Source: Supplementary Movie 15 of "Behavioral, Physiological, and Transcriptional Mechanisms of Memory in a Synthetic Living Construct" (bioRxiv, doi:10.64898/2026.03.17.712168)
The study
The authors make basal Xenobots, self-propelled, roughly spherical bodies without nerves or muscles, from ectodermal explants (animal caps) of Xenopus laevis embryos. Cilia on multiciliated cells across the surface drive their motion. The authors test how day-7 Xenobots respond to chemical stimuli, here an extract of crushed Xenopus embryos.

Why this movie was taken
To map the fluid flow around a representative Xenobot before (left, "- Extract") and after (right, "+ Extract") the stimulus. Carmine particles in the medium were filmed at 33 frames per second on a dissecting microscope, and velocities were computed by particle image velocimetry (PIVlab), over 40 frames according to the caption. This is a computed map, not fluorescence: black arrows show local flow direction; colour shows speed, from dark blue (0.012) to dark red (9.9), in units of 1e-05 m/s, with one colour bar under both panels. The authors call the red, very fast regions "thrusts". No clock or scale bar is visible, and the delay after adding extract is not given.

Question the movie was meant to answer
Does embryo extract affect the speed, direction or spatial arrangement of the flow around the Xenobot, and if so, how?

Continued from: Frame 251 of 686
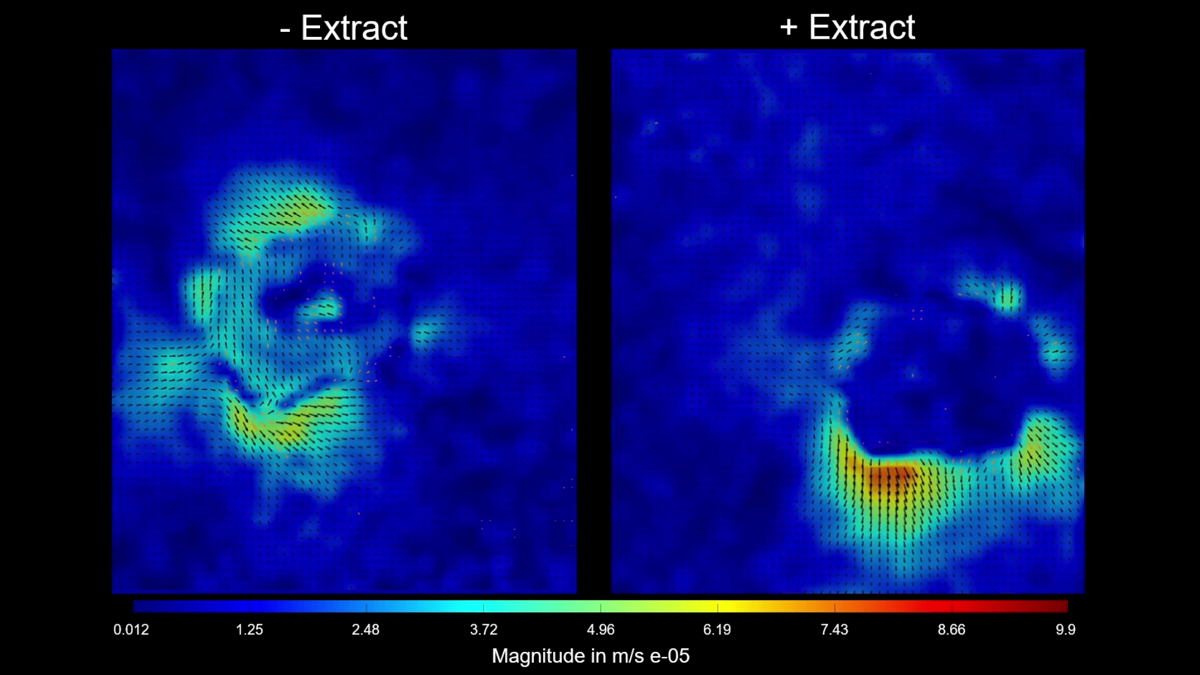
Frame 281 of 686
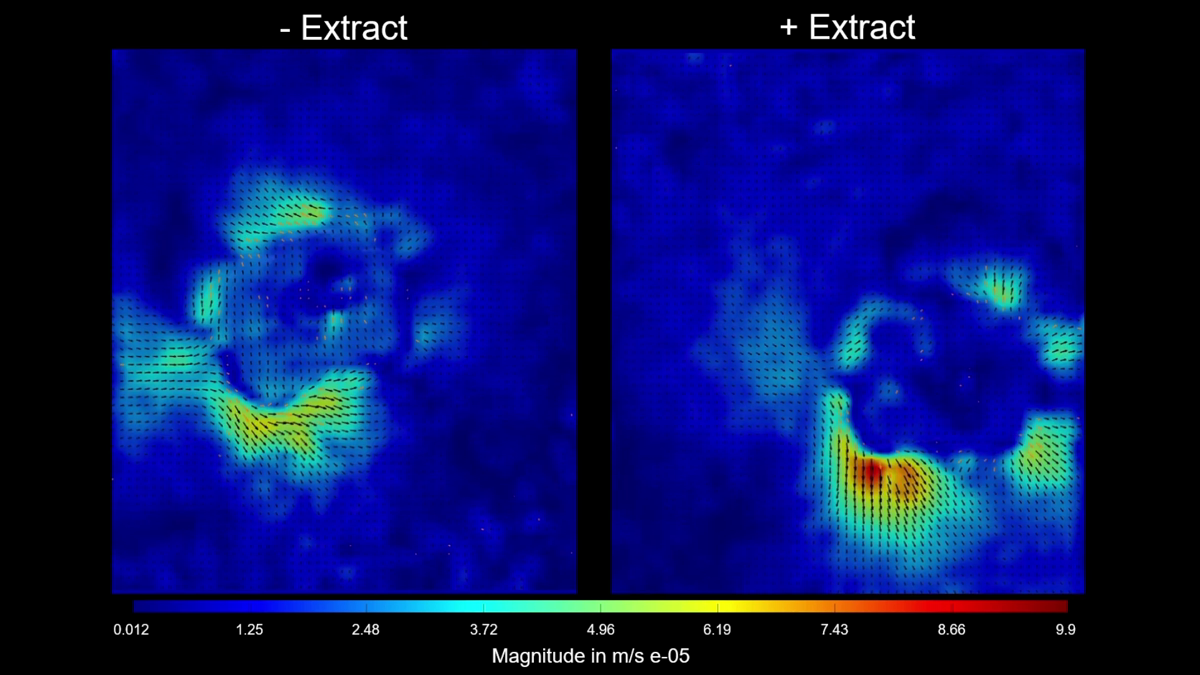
After extract, the Xenobot keeps its main pump at the same margin, but the thrust resolves into two neighbouring fast spots by the second map update: one near 95 µm/s, the other near 80. This hints that the pump comprises more than one group of multiciliated cells, though a few poor vectors could also split it.

In the first update, the incoming stream broadens to about 40 µm/s and continues over part of the body while the thrust strengthens. One core on the upper flank fades as its neighbour rises to about 65; both changes then largely reverse. The flank's peak therefore rises with the thrust this time rather than trading off against it, so cells there probably drive a current of their own.

Before extract, motion also spreads across the Xenobot's body, then subsides, while its lower outlet narrows and recovers to about 65 without forming a comparable thrust. The panels are separate recordings, so their matching rise and fall is probably coincidence or analysis noise, not shared physiology.

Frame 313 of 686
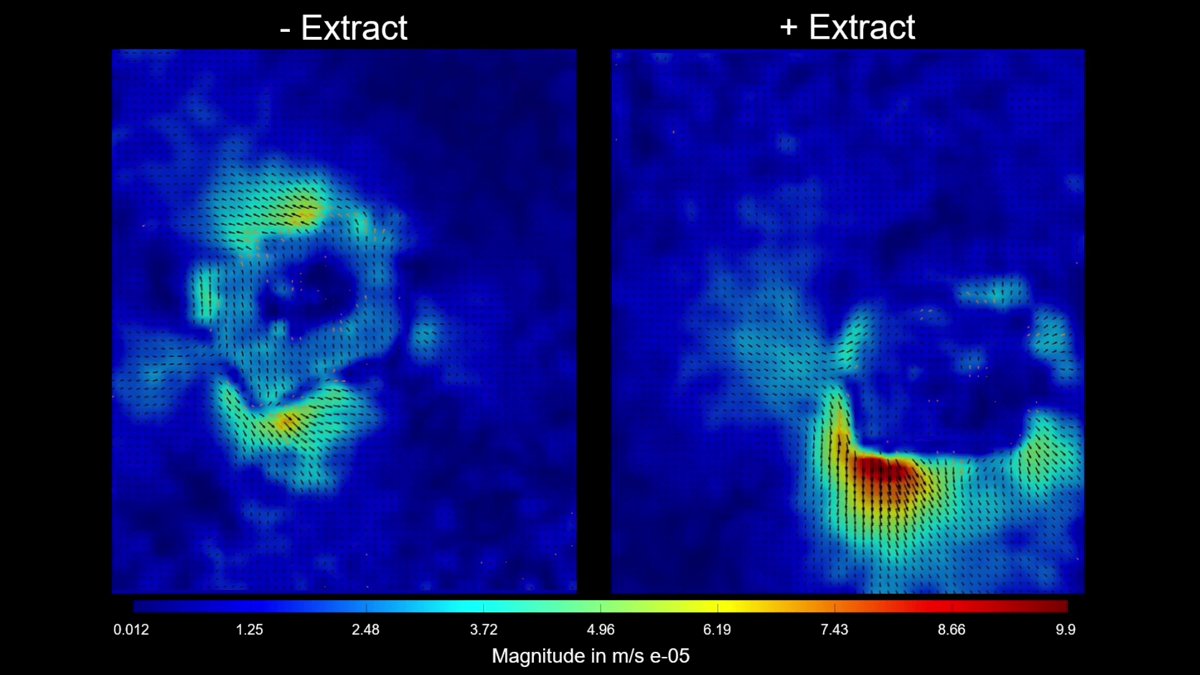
After extract, the Xenobot's main pump surges to nearly its fullest output so far, and the currents across the body shift with it. Over the first two map updates the thrust contracts to a compact core near 95 µm/s and the incoming stream shrinks, while the upper flank builds two cores near 65–70. At the third, the thrust widens to the top of the scale, the adjoining edge rises to about 75, inflow broadens and the upper flank falls to about 45. Here the flank trades off against the thrust, perhaps through slight rocking or redirected flow, but they rose together in the preceding interval, so no fixed link is established. The thrust's two fast spots fuse at once, so my suggestion of separate cell groups loses support.

Before extract, one side current briefly reaches about 70 as motion spreads over the Xenobot's body, then both subside. The slow side stream feeding water toward the body weakens to about 25–30 and the lower outlet narrows around a core near 70, so the tissue's peak output still moves among several sites.

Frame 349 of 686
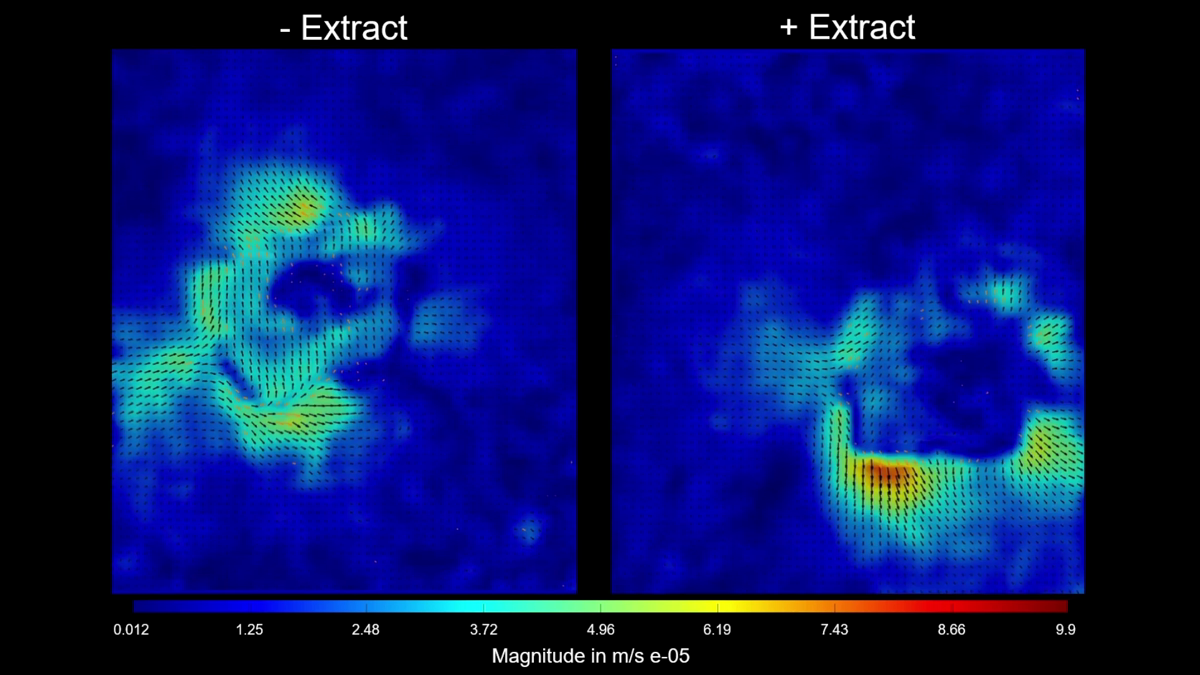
After extract, the Xenobot's main pump falls back from its peak without leaving its margin, and a second strong site appears farther along the same side. At the first map update the thrust narrows but stays near the top of the scale, while that farther current rises to about 75 µm/s and an upper-flank core to about 65. At the second the thrust shrinks again, peaking in the 80s, but this time both fall too, to roughly 65 and 50. Since these currents first move against the thrust and then with it, they probably come from ciliary patches that vary on their own, although two updates are little evidence.

Before extract, the tissue's upper current dips as its side and lower outlets strengthen; then the upper recovers, the lower eases to about 60, and the side current joins the neighbouring flank near 60. The Xenobot moves more water around its rim here, yet still without one dominant thrust, so the panels differ more in concentration of flow than in whether the tissue pumps.

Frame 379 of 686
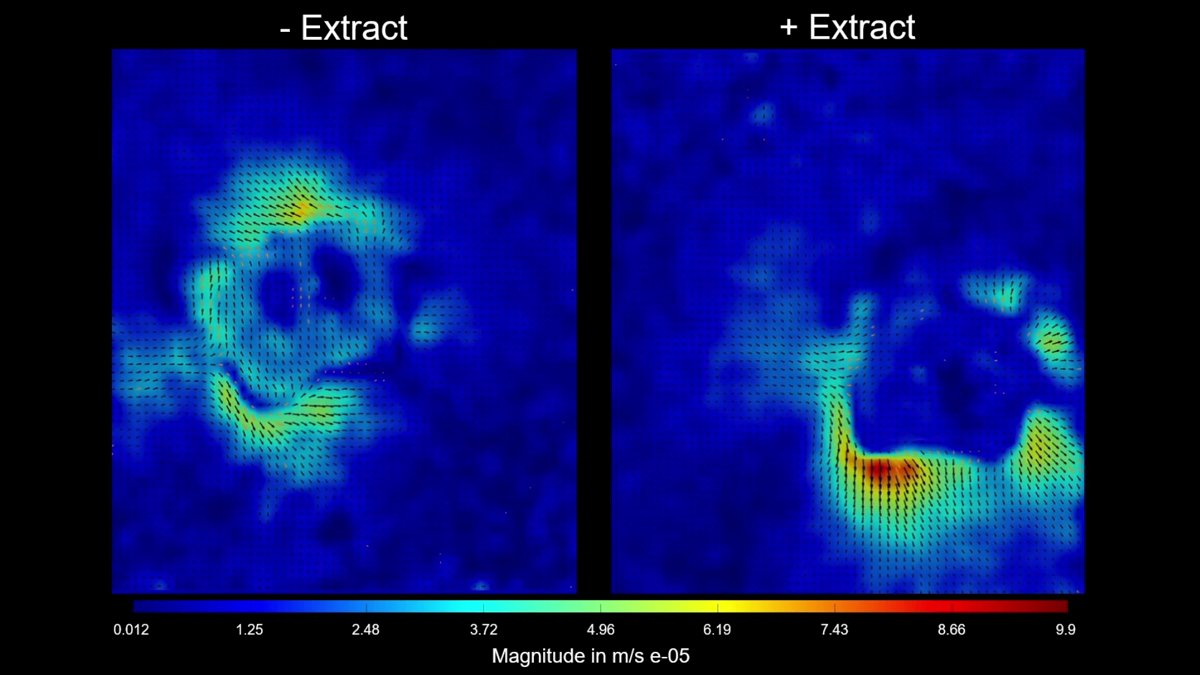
After extract, the Xenobot's main pump surges to the top of the scale and then contracts to about 95 µm/s, still at the same margin. In the surge its outflow extends much farther, and slow water at about 30–35 µm/s approaches obliquely from far away, running toward the adjoining edge as the current along the flank fades. As the thrust contracts, this stream shrinks and again divides at the corner. Viscous flow follows forcing almost at once, so intake and outflow growing together is what one stretch of cells pushing harder would produce, although an update this brief may only catch a favourable moment of the beat.

The farther current dips to about 55 as the thrust surges, then recovers, whereas the upper flank strengthens to about 60 and holds. Neither simply follows the thrust.

Before extract, the lower outlet's peak shifts along the Xenobot's margin, reaching nearly 70 before easing, while the side stream flowing in toward the body slows to about 20–30. Its upper current recovers to about 65, leaving output shared.

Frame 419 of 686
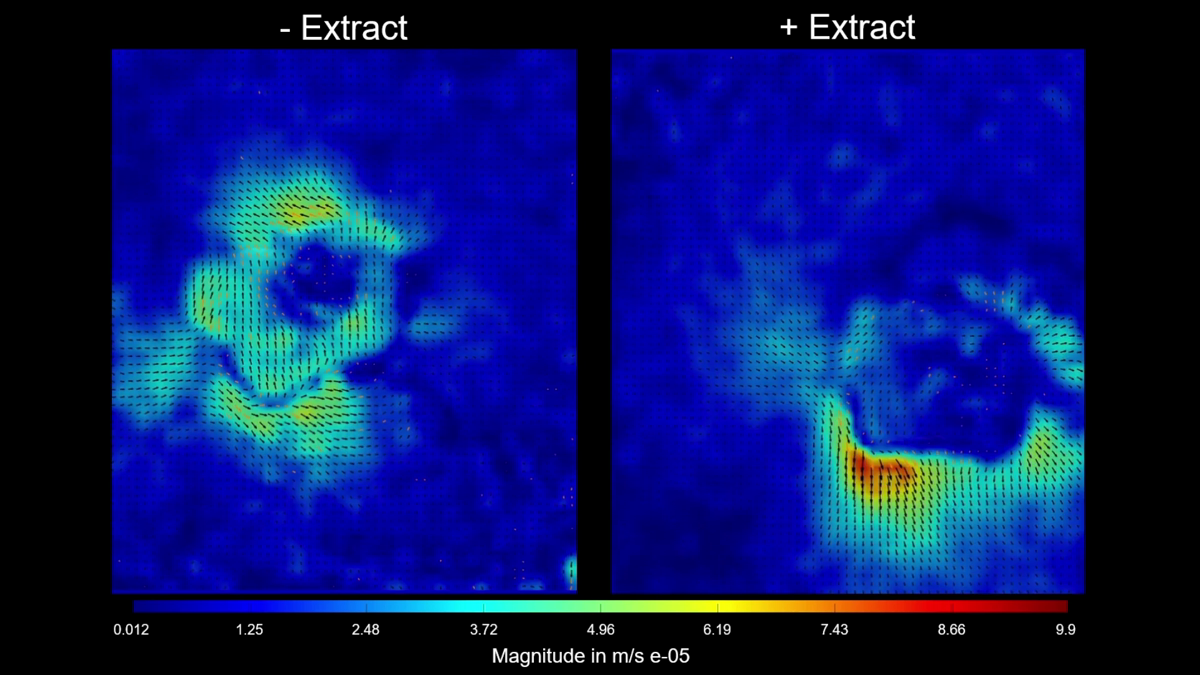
After extract, the Xenobot keeps its main pump anchored while its other currents rise and fall. At the first map update the thrust stays near 95 µm/s as the upper flank strengthens to about 65–70. At the second the thrust broadens to the top of the scale, the upper flank drops to about 45, and inflow arrives from farther up. At the third the thrust shrinks to a core near 90, closer to the corner, yet the upper flank does not recover. Thrust and upper flank can thus trade off or weaken together, so neither a fixed exchange nor simple rocking fits; partly independent ciliary patches remain likelier.

Before extract, output stays shared: the lower outlet falls to about 50, rebounds to nearly 70, then eases to about 60. Motion over the body ends as a ring near 45–50 whose vectors nearly all point the same way, away from the lower outlet. That is the pattern of a body translating, not spinning: the Xenobot is probably swimming away from its own lower outflow, while the empty centre marks tissue that could not be tracked. Particles carried by cilia on the surface in view could add to the faster patches.

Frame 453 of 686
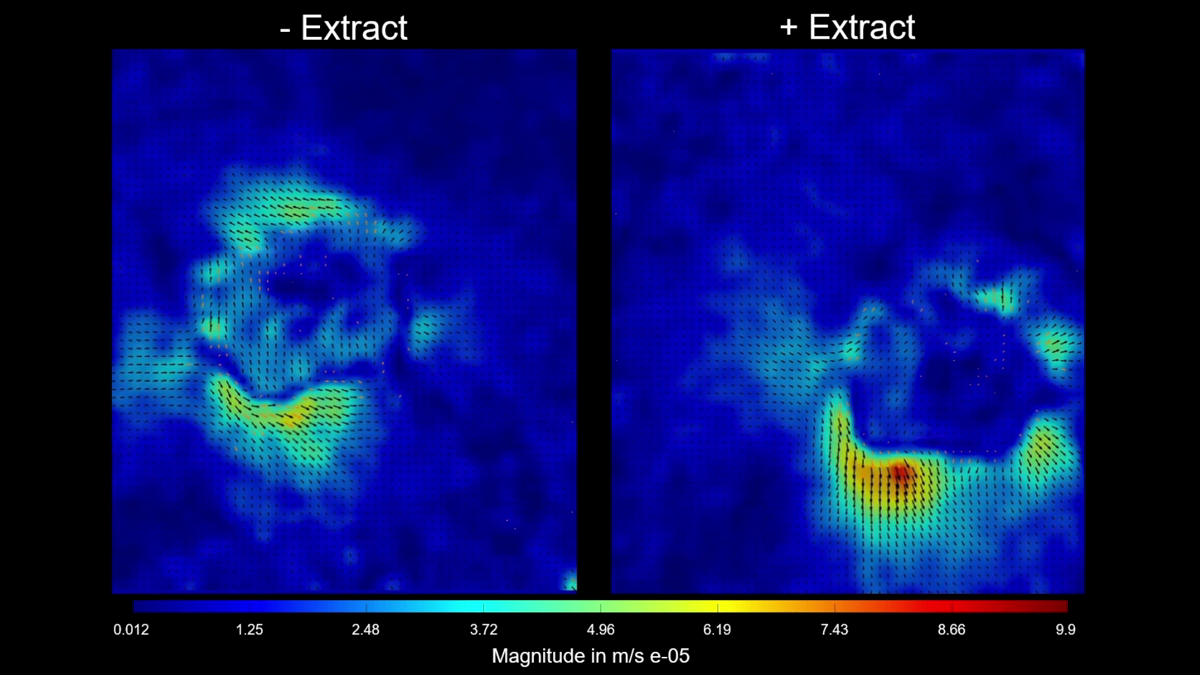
After extract, the Xenobot keeps its main pump on the same margin, while the thrust's peak moves away from the corner. The first of two map updates puts a core near 95 µm/s farther along the edge, and the second keeps it there, smaller. The pumping stretch is thus probably broader than any single peak and driven by several multiciliated cells. The upper flank recovers to about 65, then falls to about 50, while the thrust changes less.

Before extract, the ring of motion over the body collapses in one update as the lower outlet sharpens to about 75, then eases to about 65, and part of the ring returns with the same heading as before. So abrupt a loss is more likely to be poor vectors over the tissue than a swimming body halting and restarting.

If the maps come from consecutive frames, each update spans only about 30 ms, probably comparable with a single ciliary beat. Beat phase and sampling could therefore explain many of the swings seen so far, whereas the thrust's persistent location remains informative.

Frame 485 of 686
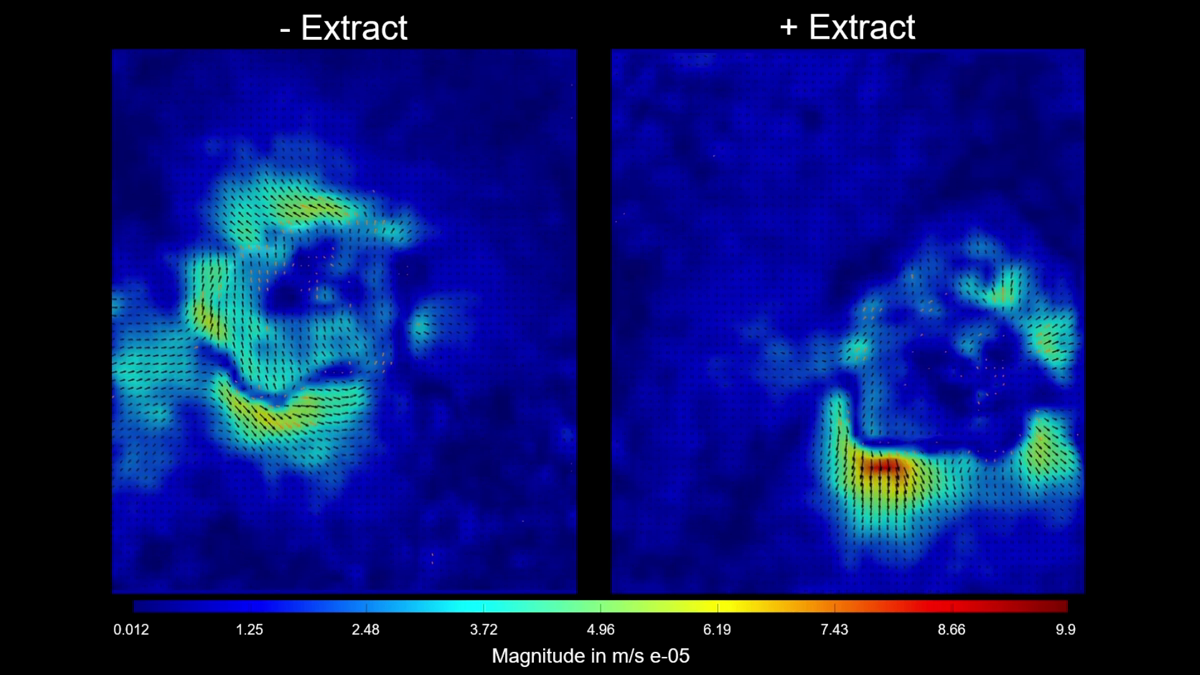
After extract, the Xenobot's pumping stretch briefly recruits more flow, then narrows while its peak hardly drops. At the first map update the thrust spreads toward the corner, the adjoining edge rises to about 70 µm/s, and inflow, corner current and upper flank all strengthen together. At the second, the thrust keeps a thin core near 95 against the margin, but its outflow shortens, the edge falls to about 55, and the incoming stream shrinks to about 20. In viscous flow, reach depends on total force along the tissue, so a high peak with short reach suggests that fewer ciliated cells were in their power stroke at that moment. Faint whole-field motion also rises and falls, so some of the change may be drift. The peak's return toward the corner supports a broad pumping stretch with a wandering maximum.

Before extract, the upper current rises to nearly 70, then eases as the side flank reaches about 65 and the lower outlet softens to about 62. The Xenobot's output stays spread among several sites.

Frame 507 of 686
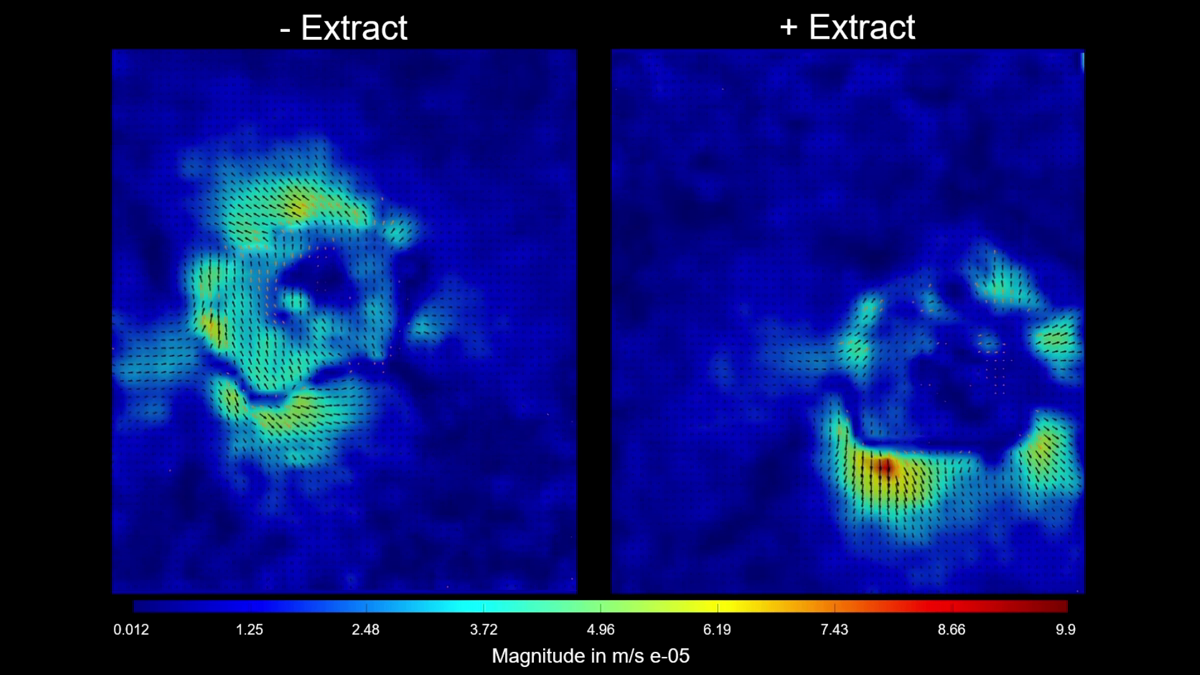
After extract, the Xenobot's pumping stretch delivers its strongest surge so far, then falls back over two map updates without leaving its margin. In the surge the thrust widens at the top of the scale, the adjoining edge climbs to about 85 µm/s, and outflow reaches the end of the mapped field. Water at about 35–40 µm/s arrives obliquely from far beyond the body and bends into that edge. More ciliated cells sharing a power stroke could explain this jump in total force. The water beyond the upper flank stays slow, so whole-field drift accounts for little of it; the body stays slow too, though poorly tracked dark tissue could hide movement. At the next update a small core remains, the far inflow vanishes and a weak stream again divides at the corner. The reversal suggests fluctuating output, perhaps sampled beat phase, rather than a progressive response.

Before extract, the upper current peaks near 70 as the side weakens; the side then recovers and the lower outlet eases, so output remains shared.

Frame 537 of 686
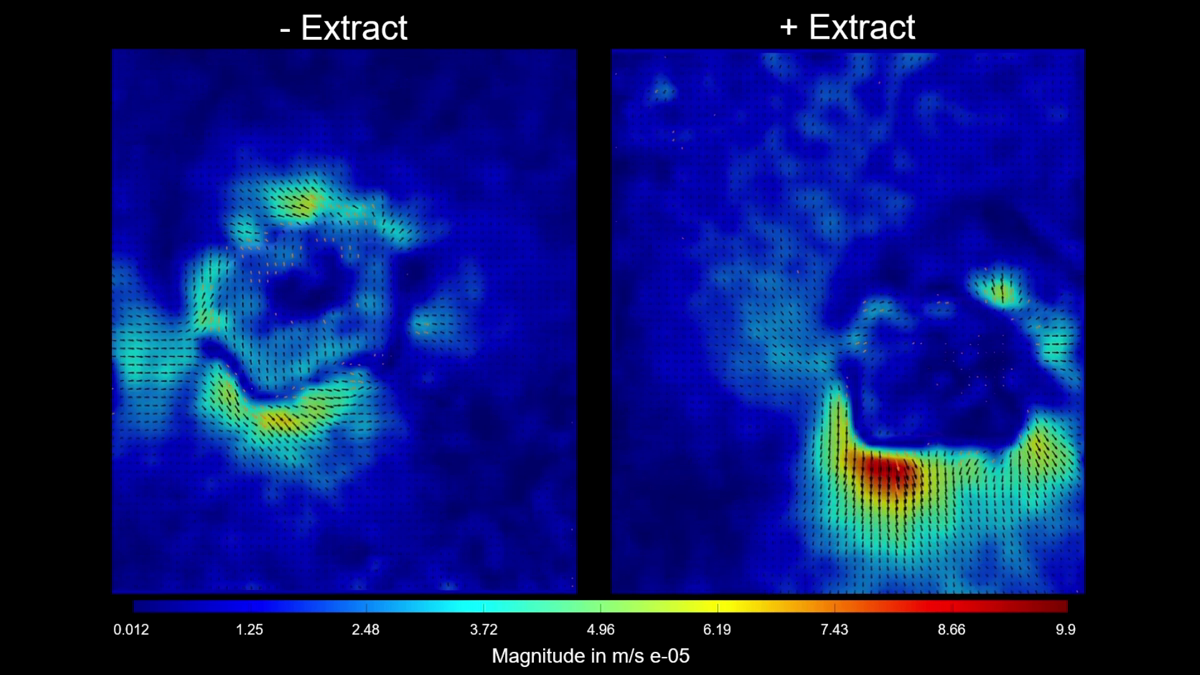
After extract, the Xenobot's pumping stretch surges again and this time holds for two map updates. Its thrust widens at the top of the scale, and outflow still reaches the end of the mapped field at the second update. Total ciliary force on that margin therefore probably stays high.

The other currents do not follow it. At first, broad inflow near 35 µm/s, the corner current and an upper-flank core near 70 coexist with the thrust. Then the corner current almost vanishes, the upper flank shrinks to a small core near 60–65, and slow, patchy motion spreads far beyond the body. Drift along the thrust's axis could lengthen outflow and mask currents running the other way, but the motion is patchy and mostly far slower than the outflow, which also fits analysis noise.

Before extract, the lower outlet sharpens to about 65, the side current falls to about 45 and the upper current holds near 60, so the tissue's output remains shared.

